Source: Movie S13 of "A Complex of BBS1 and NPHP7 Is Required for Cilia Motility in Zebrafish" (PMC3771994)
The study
The authors use morpholino (MO) injection at the 1-cell stage to knock down two ciliopathy-related genes, bbs1 and nphp7.2, singly or together, and examine the embryonic kidney (pronephros) and its cilia.

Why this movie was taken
It is a control for the single and combined knockdown movies. The embryo received standard control MO (0.3 mM, matching the total dose in the other groups); the methods say p53 MO was also injected in all groups. It carries the transgene βact:Arl13b-GFP, which labels cilia with GFP, shown here in greyscale (bright = GFP). The view is a single panel of the middle part of the pronephric tubule in a live embryo at 55 hours post-fertilization, mounted in agarose. BDM was applied to remove interfering signal from blood flow. Confocal imaging was at 30 frames per second, replayed in real time according to the methods; no clock is printed. Scale bar 10 µm.

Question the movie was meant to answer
How do the GFP-labelled cilia in this part of the tubule behave over time in a control-injected embryo, for comparison with knockdown embryos?

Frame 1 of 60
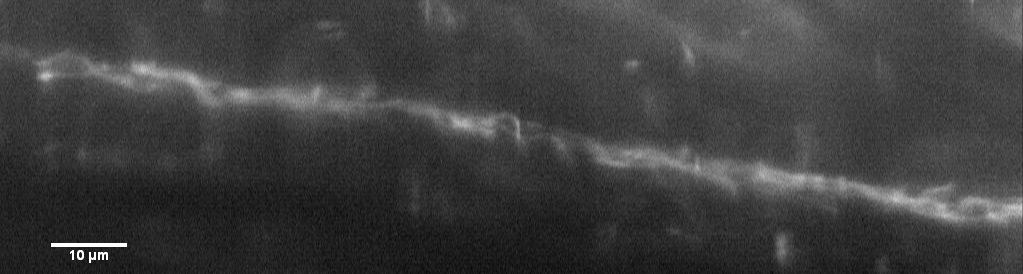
The pronephric tubule is a simple epithelial tube that carries filtrate from the glomerulus toward the cloaca, and its cells send cilia from their apical surfaces into the lumen. In zebrafish, other work shows that singly ciliated cells line this duct, with multiciliated cells interspersed in the middle region, and that their dynein-driven beating helps move fluid along. Arl13b, a small GTPase anchored in the ciliary membrane, carries the GFP here, so the cilia shine while the tubule cells stay nearly dark. BDM inhibits muscle myosin and quiets the heart, but it does not target axonemal dynein, so ciliary beating should persist. The recording tests whether control cilia beat, and how fast and how regularly, as a baseline for bbs1 and nphp7.2 knockdown.

At this moment the cilia fill a narrow lumen, lying along its axis and overlapping in a nearly continuous strand only a few micrometres wide, with no sign of the dilation seen in cystic kidneys. Individual cilia emerge where the strand loosens: one hooks over near the middle, and in the close-up others splay out or arch around a small gap. These curves are probably bends caught mid-beat, but one frame cannot separate beating from a fixed curve. Faint spots outside the tubule are probably cilia on neighbouring tissues.

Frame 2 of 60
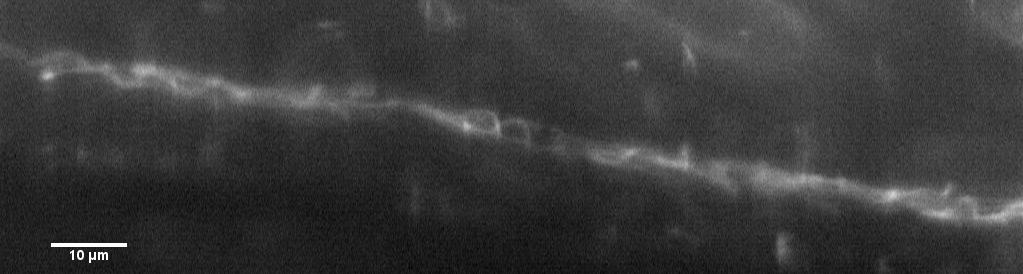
The cilia are actively beating: within a single frame interval, about 33 ms at the stated rate, they change shape along most of the visible tubule. Where one hooked cilium stood out mid-tubule, two adjoining arches now bow across the lumen, and upstream or downstream of it the strand has been redrawn into new crests and dips. The faint spots in neighbouring tissue hold their places, so the embryo has not shifted and the heartbeat is not shaking the tubule. This settles the earlier doubt: the curves are mostly bends in moving axonemes, not fixed shapes.

Underneath, dynein arms are probably sliding doublet microtubules on alternating sides of each axoneme, sending bends toward the tip. One bend in the close-up seems displaced about 3 µm along the tubule, but overlapping cilia make its identity uncertain. Because other work puts pronephric beating at tens of hertz, near this frame rate, neither wave direction nor frequency can be read from one step.

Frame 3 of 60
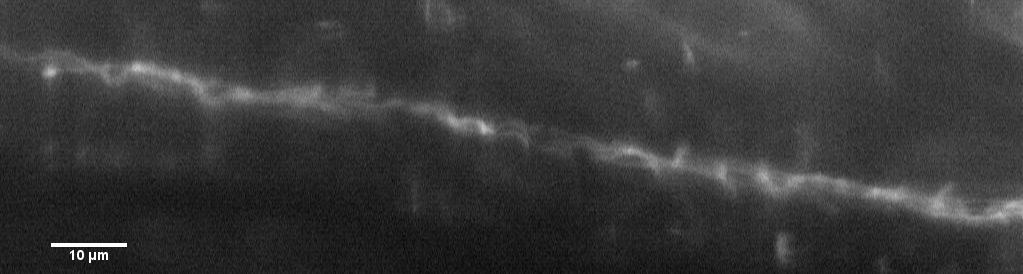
The control cilia keep beating, and their bends reverse within one frame interval. In the close-up, cilia that were separated around a small gap have come together into one smooth curve, and a dip now lies about where a crest was. That is what alternating dynein activity on opposite sides of the axoneme would produce, although a neighbouring cilium sweeping into the focal plane could look similar. Mid-tubule, the first of the two arches has flattened into a bright, compact stretch while the second persists only faintly, so these cilia have probably swung back toward the lumen axis or partly out of focus.

Not everything moves equally: a bright spot at one end of the visible tubule and two short upright projections farther along nearly keep their places. These may be ciliary bases or less motile cilia, but a beat close to the frame rate could also make them look still. The dip lies 3–4 µm from the nearest earlier one, but identity is too uncertain to give wave speed or direction.

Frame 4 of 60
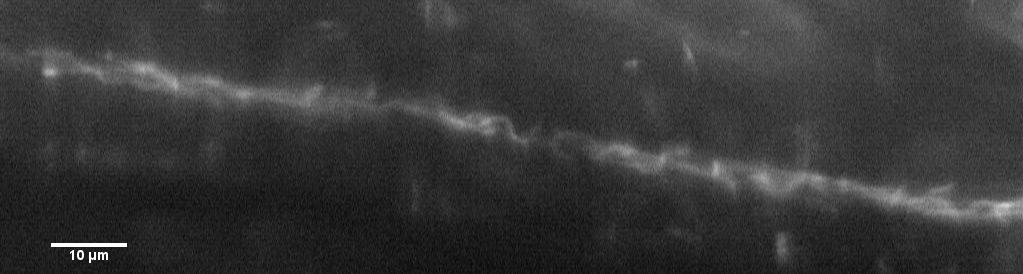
The cilia bend the other way again, as expected if dynein activity keeps switching between opposite sides of each axoneme. In the close-up, the smooth curve has opened into two strands, one ending in a sharp kink, and a crest now occupies about the place where the dip was. The kink lies roughly 5 µm from that old dip, but it may belong to another cilium, so it still gives no wave speed.

Mid-tubule, the compact stretch has sprung back into a steep hook, with a fainter arch beside it. Its likeness to the first frame suggests a repeating stroke, though sampling near the beat rate prevents counting cycles.

The short upright projections noted as nearly still now look more motile: at least one has folded down toward the strand. The bright spot at the tubule's end has also crept about 0.7 µm along the tubule since the first frame, while spots in neighbouring tissue stayed put, so it is probably a weakly moving cilium rather than a fixed base. The ciliated lumen stays narrow while its contents rearrange, so the beating is not visibly widening it.

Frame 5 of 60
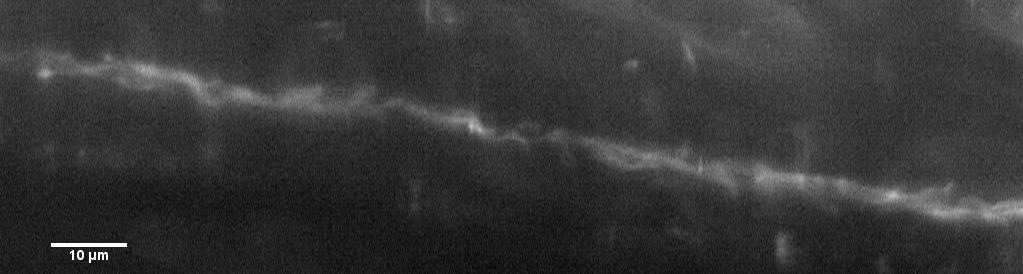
The cilia go on beating, and in the close-up they now bend as a wave-like train: the two loose strands and sharp kink have given way to a smooth S-shaped descent into a dip, followed by a lower crest and a second dip. The dips lie about 8 µm apart. If one cilium formed both, that would approximate its bending wavelength, as dynein-driven sliding sent successive bends along the axoneme; overlapping neighbours beating in similar phase could draw the same pattern.

Mid-tubule, the steep hook has collapsed again into a bright, compact bend and a thin strand near the lumen axis, much like two frames earlier. This return strengthens the case for a repeating stroke, but does not establish its period, because whole beats may fit between frames.

The bright spot at the tubule's end has shifted by somewhat under 1 µm while spots in neighbouring tissue stayed put, so it is probably a weakly moving or rocking cilium rather than a fixed base.

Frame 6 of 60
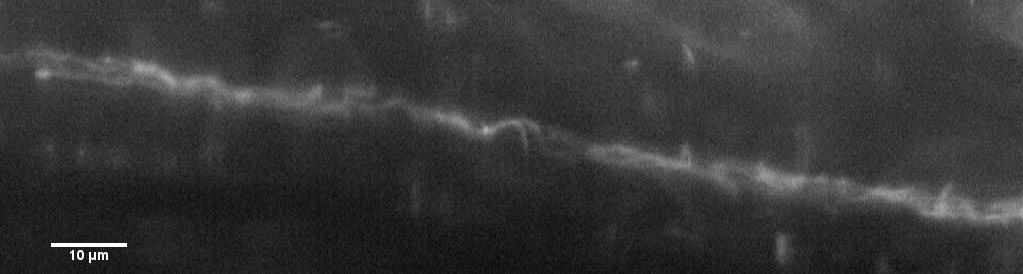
The mid-tubule cilia swing out again: the compact bend has become a dip followed by a rounded crest about 4 µm along, whose far side drops steeply across the lumen. Extended hooks or arches in frames 1, 2, 4 and 6 and compact bends in 3 and 5 support recurrent bending, presumably driven by dynein switching sides, although the recent two-frame alternation may be aliased and is not a measured beat period.

The arch is shared, then splits into two descending ends. This probably means two cilia bending nearly in phase, perhaps coupled through the fluid in the narrow lumen, but one fast cilium caught at two positions during the exposure could look the same.

Farther along, a short projection that lay low now stands upright, further evidence that such projections are motile. At the tubule's end, the bright spot barely moves as the strands beside it separate; it now appears joined to a thin strand, so it could be a cilium's base or a slow-moving end.

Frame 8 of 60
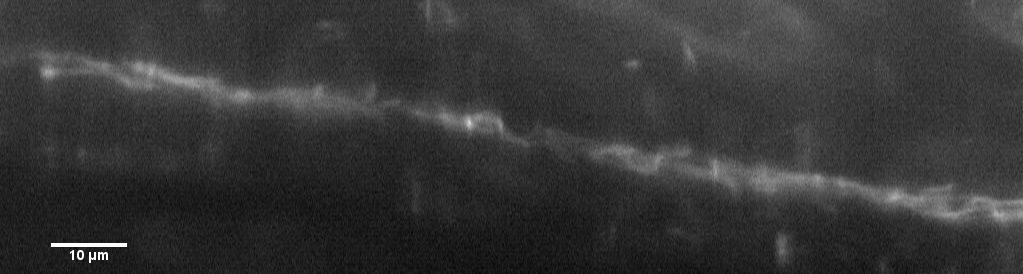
The mid-tubule cilia keep bending, and for the first time a bend can be followed in steps: the crest and its steep far side shift about 3 µm over two frame intervals, toward the tubule end with the bright spot, and the dip beside them moves the same way by about 2 µm. The shared arch with two descending ends gives way to a single one that trails into a thin end.

That end lies within about 0.5 µm of where this strand ended in several earlier frames, although the arch itself has moved, so it is probably a base attached at the lumen wall rather than a free tip. The apparent drift would then run base to tip, as dynein-driven bends normally do. Sampling near the beat rate could still reverse the direction, and a different cilium swinging into view remains possible. The cilia stay arched through all three frames, so the earlier two-frame alternation was not a stable rhythm.

Farther along, two upright projections tilt or fold toward the strand. The bright spot shifts by under 1 µm, favouring a rocking cilium over a fixed base.

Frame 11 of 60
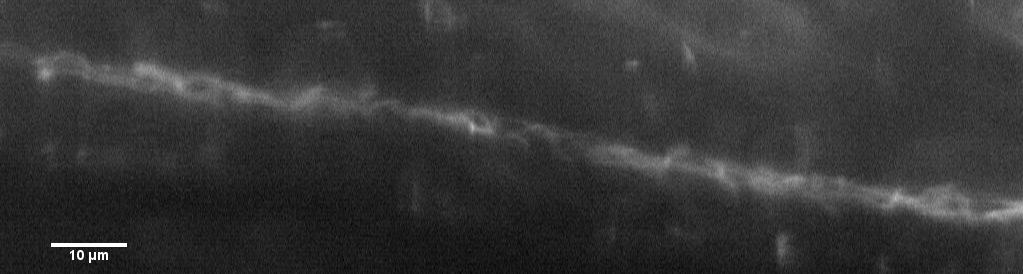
The cilia keep cycling through bends, and mid-tubule one posture seems to recur. The crest, which had drifted toward the bright-spot end, jumps back about 3 µm in one frame interval, with a steep far side and a dip about 4 µm away, much as in frame 6. It then creeps toward the bright-spot end again and by now has shrunk to a compact loop near its frame 8 position.

This three-frame recurrence suggests that dynein-driven bends repeat out of step with the camera. It would fit roughly 10 or 20 beats per second, among other values. At 10 the drift would be real and, if the strand's fixed end is a base, would run base to tip. At 20, nearer published pronephric rates, the bends would actually travel toward that end, so rate and anchoring have to be judged together.

In the close-up, another arch slides the same way, by roughly 3–4 µm over the last two intervals, so cilia far apart probably share an apparent wave direction, though neighbours trading places could mimic this. The lumen stays narrow.

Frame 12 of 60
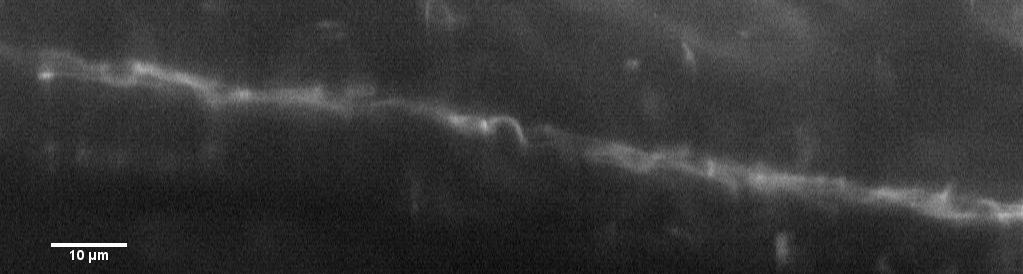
The mid-tubule cilia return to their extended posture on schedule: the compact loop is replaced by a rounded crest about 3–4 µm farther from the bright-spot end, its far side dropping steeply across the lumen. Similar crests in frames 6, 9 and now 12 strengthen the three-frame recurrence, so dynein-driven bending here is probably quite regular. It still fits about 10 or 20 beats per second, among other values, so the frames alone do not fix the rate or the true wave direction.

In the close-up, two strands around a gap have come together into one smooth descent to a dip, probably as neighbouring cilia swing into line, though one may have left focus. The crest at its upper end keeps its place, so part of this bundle may be near a ciliary base or caught at a similar phase. Toward the opposite end from the bright spot, a short projection now stands upright while another has folded down, so motility extends along the tubule.

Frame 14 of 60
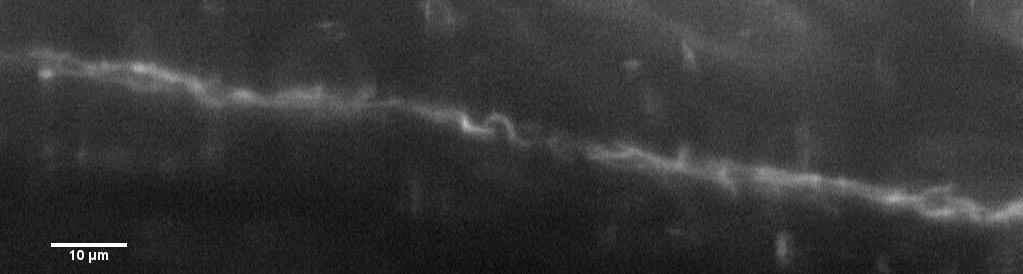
The mid-tubule cilia keep bending, but their rhythm looks less regular than I described. The extended arch dissolves for one frame into faint, forked strands above a flat one, then re-forms only about 1 µm nearer the bright-spot end. The three-frame pattern predicted a compact loop displaced by about 3 µm, so the recurrence was overstated and its 10 or 20 beats per second is not secure. Dynein activity may vary from beat to beat, or neighbouring cilia with different phases may take turns in the focal plane. The forked strands fit either two cilia or one moving quickly during the exposure.

The re-formed arch now belongs to a serpentine strand: a steep descent, a dip, the crest, then a second, fainter dip about 5–6 µm from the first. If this is one axoneme, it carries successive bends at once, as a travelling wave would.

Towards the bright-spot end, two short projections stand up together and then sink, so they too are still beating.

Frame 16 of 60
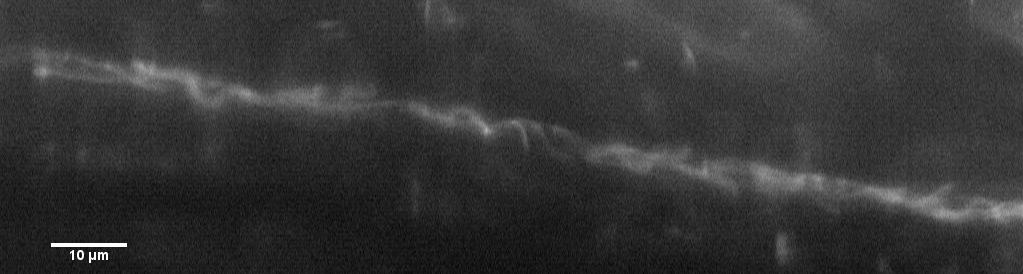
The mid-tubule cilia pass through another stroke, and some bends now appear to shift away from the bright-spot end, opposite to the drift in frames 6–8. The steep descent and its dip move about 1–1.5 µm per frame that way, while the crest beyond flattens into a nearly straight strand, then a broader arch stands about 2 µm farther along. The strand and the arch's sharp limb both end at the place where the earlier arches ended, as a base attached to the lumen wall would make them do.

If that is a base, this drift runs toward it, against the base-to-tip direction of dynein-driven waves. It is therefore probably a sampling effect near this frame rate, or it belongs to another cilium overlapping the first. The arch's fainter, more distant limbs probably belong to neighbouring cilia or to motion during the exposure.

Beyond the arch, one upright projection folds down while another farther along rises and tilts again, so beating remains widespread and neighbours are not all in step.

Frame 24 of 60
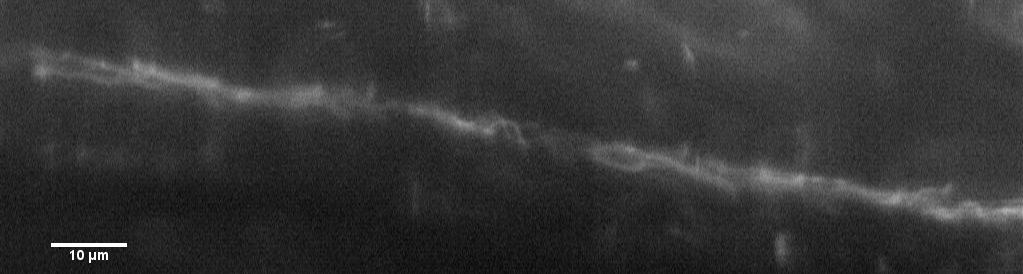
The cilia keep beating without visible slowing, and one bundle now looks anchored. In the close-up, a bright crest stays within about 1 µm while the strand beyond it, away from the bright-spot end, bends sharply, straightens, bends again and is nearly straight now. The crest is probably where ciliary bases cluster, perhaps on a multiciliated cell. From frame 20 to 21 a bend moves about 2 µm away from it, the base-to-tip direction expected of dynein-driven waves, though aliasing could still reverse it.

Beyond mid-tubule, an upright projection steps about 2 µm per frame toward the bright-spot end, jumps back, and repeats: frames 17 and 21, 19 and 23, and 20 and 24 match. Such projections, which I described as folding and rising, may therefore be bends passing along cilia. A four-frame recurrence fits 7.5 or 22.5 beats per second, among other values. The extended mid-tubule hook instead returns in frames 16, 19 and 22, and the anchored bundle does not share the four-frame rhythm either, so synchrony is only partial.

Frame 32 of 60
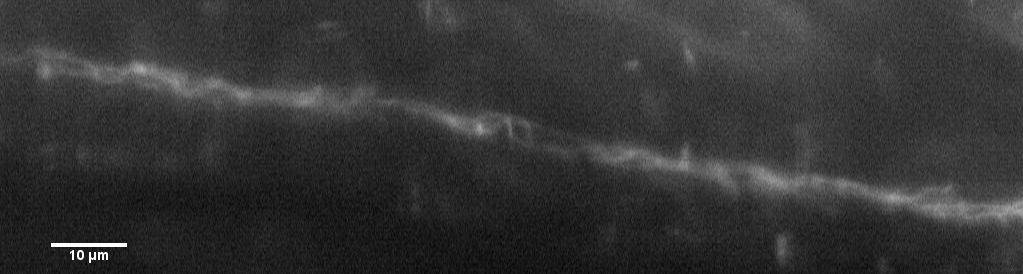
The cilia keep beating, and different bundles run at different rates. In the close-up, at the end opposite the bright spot, postures recur about every three frames: 25, 28 and 31 match, and 29 resembles 32. Up to now the upright projection beyond mid-tubule has returned about every 3.7 frames and the anchored bundle near the bright-spot end about every 2.3, while mid-tubule an extended hook stands in 26 and 28 and a double one in 32, with no fixed interval. These spacings fit about 10, 8 and 13 beats per second, or 20, 22 and 17 if the cilia outpace the camera. Undersampling one shared rate would give the same spacing everywhere, so each cell's cilia probably set their own dynein-driven rhythm, with at most loose coupling through the luminal fluid.

The close-up also shows a slanted projection whose outer end stays within roughly 0.5 µm while its shaft swings between steep and shallow and the strand beneath rebends. That end is probably a base anchored in the apical membrane at the lumen wall, although a tip held against the wall is possible. My suggestion that such projections are passing bends therefore does not fit this one.

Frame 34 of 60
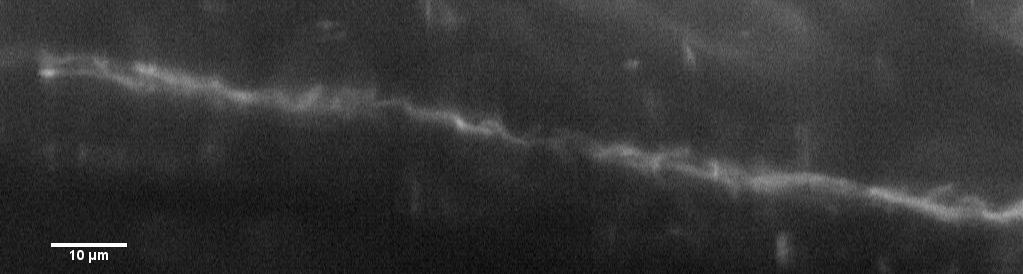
The anchored bundle near the bright-spot end sends another bend away from its fixed crest. The crest, probably the one noted at frame 24, shifts by under 1 µm while the dip beyond it deepens and moves about 3–3.5 µm in one frame interval; the strand then nearly straightens. This is the second such shift away from the crest, so bases near the crest with dynein-driven bends running outward remain a plausible reading. If it is the same bend, its speed is roughly 100 µm/s, but aliasing still leaves speed and direction unsettled.

Mid-tubule, the cilia fold from the open arch to a compact bend, then to a wavy strand with a small loop, so they are still passing through their stroke. In the most distant part of the visible tubule, the slanted projection steepens and flattens while its outer end again stays put, supporting a pivot at the lumen wall. The bright spot shifts by about 0.4 µm while strands beside it open around a gap, more than spots in neighbouring tissue move, so it still looks like a weakly rocking cilium.

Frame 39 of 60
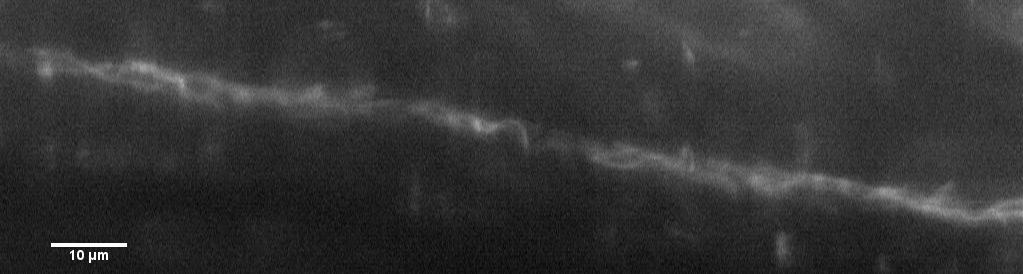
The mid-tubule cilia pass through a stroke that can be followed step by step. A rounded arch with a steep limb creeps toward the bright-spot end over three frame intervals, about 4 µm in all, and tightens into a small loop. It then springs back in one interval to an extended arch. The loop resembles the one four frames before it, but the new arch matches that of four frames earlier poorly, so one such reset does not fix a period. During the creep a second arch appears about 4–5 µm beyond the first, so successive bends probably share an axoneme, though it could belong to a neighbour.

The outermost strand repeatedly ends at nearly the same place, and the slanted projection's outer end stays put too, as bases attached at the lumen wall would. If so, the mid-tubule creep runs base to tip, which would be its true direction at about 7–10 beats per second. Near 20 or more, closer to published pronephric rates, the bends would instead run toward the base, so either the rate here is lower or this end is a tip held in place.

The bright spot moves about 0.5 µm over the same frames, as a rocking cilium would.

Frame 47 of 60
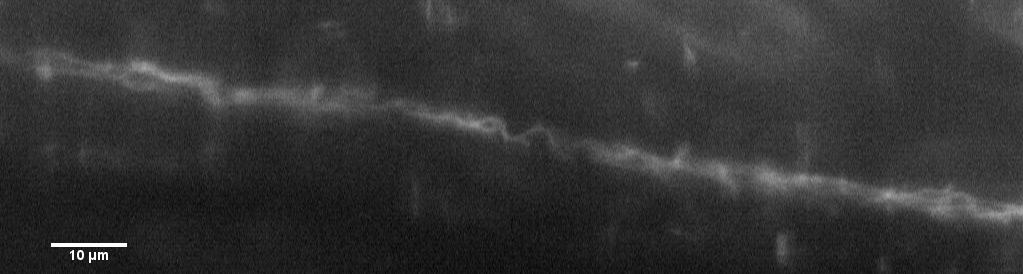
The anchored bundle again sends a bend outward from its fixed crest: twice, seven frames apart (39 to 40 and 46 to 47), a steep step jumps about 4 µm away in one interval while the crest moves under 1 µm. Frames 39 and 46 resemble each other, as do 40 and 47, and the likeness at seven frames holds through this stretch, so the stroke is regular, with probably three beats in that time. About 13 beats per second would place the intermediate steps in outward order, with bends roughly 9 µm apart; but about 17 per second would reverse the direction, and repeats at this frame rate cannot decide. The strand also meets the lumen wall at a fixed place at its far end, so bases could lie at either end.

Mid-tubule, the stroke recurs less regularly: frames 41 and 44 share an arch, and 43 and 47 share a loop, though 47 adds a dip and a second crest about 5–6 µm on. Dynein timing probably drifts between beats, or neighbours interleave in the focal plane.

Farther along, the slanted projection settles into the strand, so it is still moving. The bright spot shifts only slightly, and the lumen remains narrow with no visible loss of motility.

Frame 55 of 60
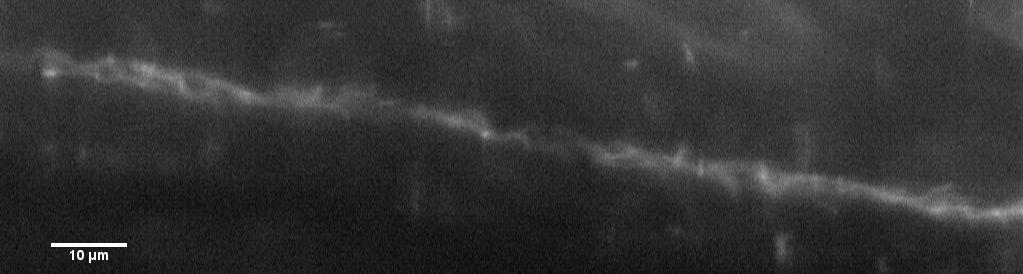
The mid-tubule cilia keep beating, and their rhythm now slips between four and three frames per recurrence. An arch with a steep limb appears in frames 47, 51 and 54, and a bright descent with a fainter, more distant crest follows in 48, 52 and 55, the later pairs matching better than the earlier ones. A steady stroke need not land on whole frames, so this may be undersampling as much as the drift in dynein timing I suggested. A repeat over seven frames fits about 21 or 9 beats per second, among other values; 21 would agree better with published pronephric rates, 9 with bends running away from the strand's fixed end.

The anchored bundle keeps a different rhythm. Its step stands farthest from the crest in 47 and 54, seven frames apart, but about 2 µm nearer in 51, which still fits three beats in seven frames, about 13 or 17 per second. It therefore beats at a different rate from its mid-tubule neighbours, so the bundles are not locked together.

In the most distant cilia, the slanted projection rises again and keeps changing pitch, while the bright spot swings over about 1.2 µm, as a rocking cilium would. Motility therefore persists along this control tubule, and its lumen stays narrow.

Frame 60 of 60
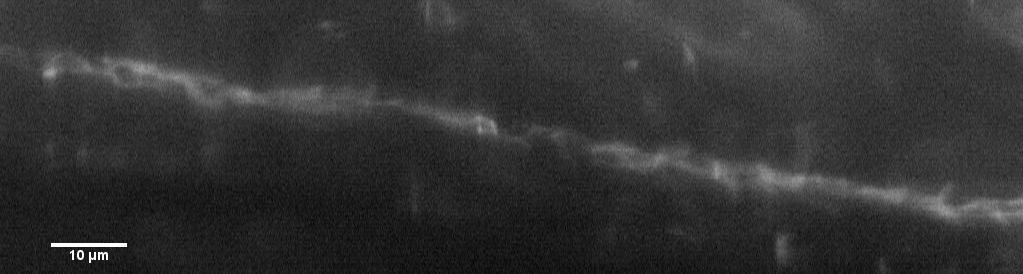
The mid-tubule cilia end the recording still beating, with one stroke readable almost step by step. An arch moves about 2 µm per frame interval toward the bright-spot end from 56 to 58, tightening into a loop, then a similar extended arch is back in 59. By 60 it is compact again. Frame 55 resembles 58 and 56 resembles 59, so the recurrence is close to three frames. Together with the earlier returns, this still fits about 21 or 9 beats per second.

Through these frames the strand ends at the same fixed place, probably a base at the lumen wall. In 57, two arches stand about 6 µm apart. If they share an axoneme, each step covers about one-third of a wavelength away from that base, which would carry dynein-driven bends base to tip at about 9–10 beats per second; at 20–21 they would run two-thirds of a wavelength toward it. Overlapping neighbours remain possible.

The slanted projection still changes pitch about its fixed outer end, the bright spot shifts by about 0.4 µm, and the lumen remains narrow. Over roughly two seconds, this control segment shows sustained, widespread motility without full synchrony; fluid flow itself was not visualized.

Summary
The pronephric tubule cells send cilia into a narrow lumen, where axonemal dynein bends them by sliding microtubule doublets. Arl13b-GFP in the ciliary membrane made this visible. Cilia were already changing shape along most of the tubule between frames 1 and 2 (0–0.03 s), while spots in neighbouring tissue stayed still, so the motion belongs to the cilia rather than the heartbeat. Mid-tubule cilia alternated between open arches and compact bends, and at 0.43 s (frame 14) formed a serpentine strand, as a travelling wave would. Their postures returned every three to four frames, irregularly, while a bundle nearer the bright spot kept a steadier stroke that recurred every seven frames (39 and 46, 40 and 47), and its bends stepped away from a nearly fixed crest (frame 34, 1.10 s). From 1.83 to 1.90 s an arch crept away from a fixed end at the lumen wall and tightened into a loop, and the cilia were still bending at 1.97 s. The ciliated strand did not visibly widen, though the tubule wall is unlabelled and two seconds is too short to judge cyst formation.

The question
The movie answers the question partly. It shows clearly that control cilia beat continuously and widely: postures differ between frames 1 and 2, mid-tubule cilia are compact in 5, arched in 14, wavy in 34 and compact again in 60, and the distant projections also change pitch. The stroke is recurrent, and bundles differ in rhythm: apparent rates are about 13 per second in the bundle near the bright spot, 9 mid-tubule where the rhythm is weakest, 8 just beyond it, and 9–11 in the most distant cilia. True frequency and wave direction remain unsettled, because at 30 frames per second these could equally be about 17, 21, 22 and 19–21, among other values. One control embryo gives a baseline of sustained motility, but the movie alone cannot show any knockdown effect or fluid flow.

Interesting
1. Neighbouring bundles beat at different rates. Undersampling hides the true values, but a single shared rate would look the same everywhere, so apparent rates of 8 and 13 per second cannot come from one rhythm. Cells may set their own beat and couple only weakly through luminal fluid. Confidence is good that rates differ and low for the cause. Imaging at 200 frames per second or faster, with phase maps along the tubule, would test it.

2. Several cilia meet the lumen wall at fixed ends, including the mid-tubule strand and the distant slanted projection, and their shafts lie toward the bright-spot end. These ends are probably bases, which would give the cilia a common tilt along the tubule. Confidence is moderate; tips held against the wall are possible. A basal-body marker such as fluorescent centrin would decide. The bright spot is different: it moves over about 1 µm, so it is more likely a rocking cilium than a base.

3. Most bends appear to run toward the bright-spot end, away from those fixed ends, but in the bundle near the bright spot they step outward from a stable crest, the opposite way (frames 20–21, 33–34, 39–40 and 46–47). If dynein-driven waves all run base to tip from the fixed ends, most cilia beat at about 8–11 per second and this bundle at about 17; if rates are instead near 20, most waves would run toward their apparent bases. Confidence is low. Fast imaging with labelled bases would resolve it.

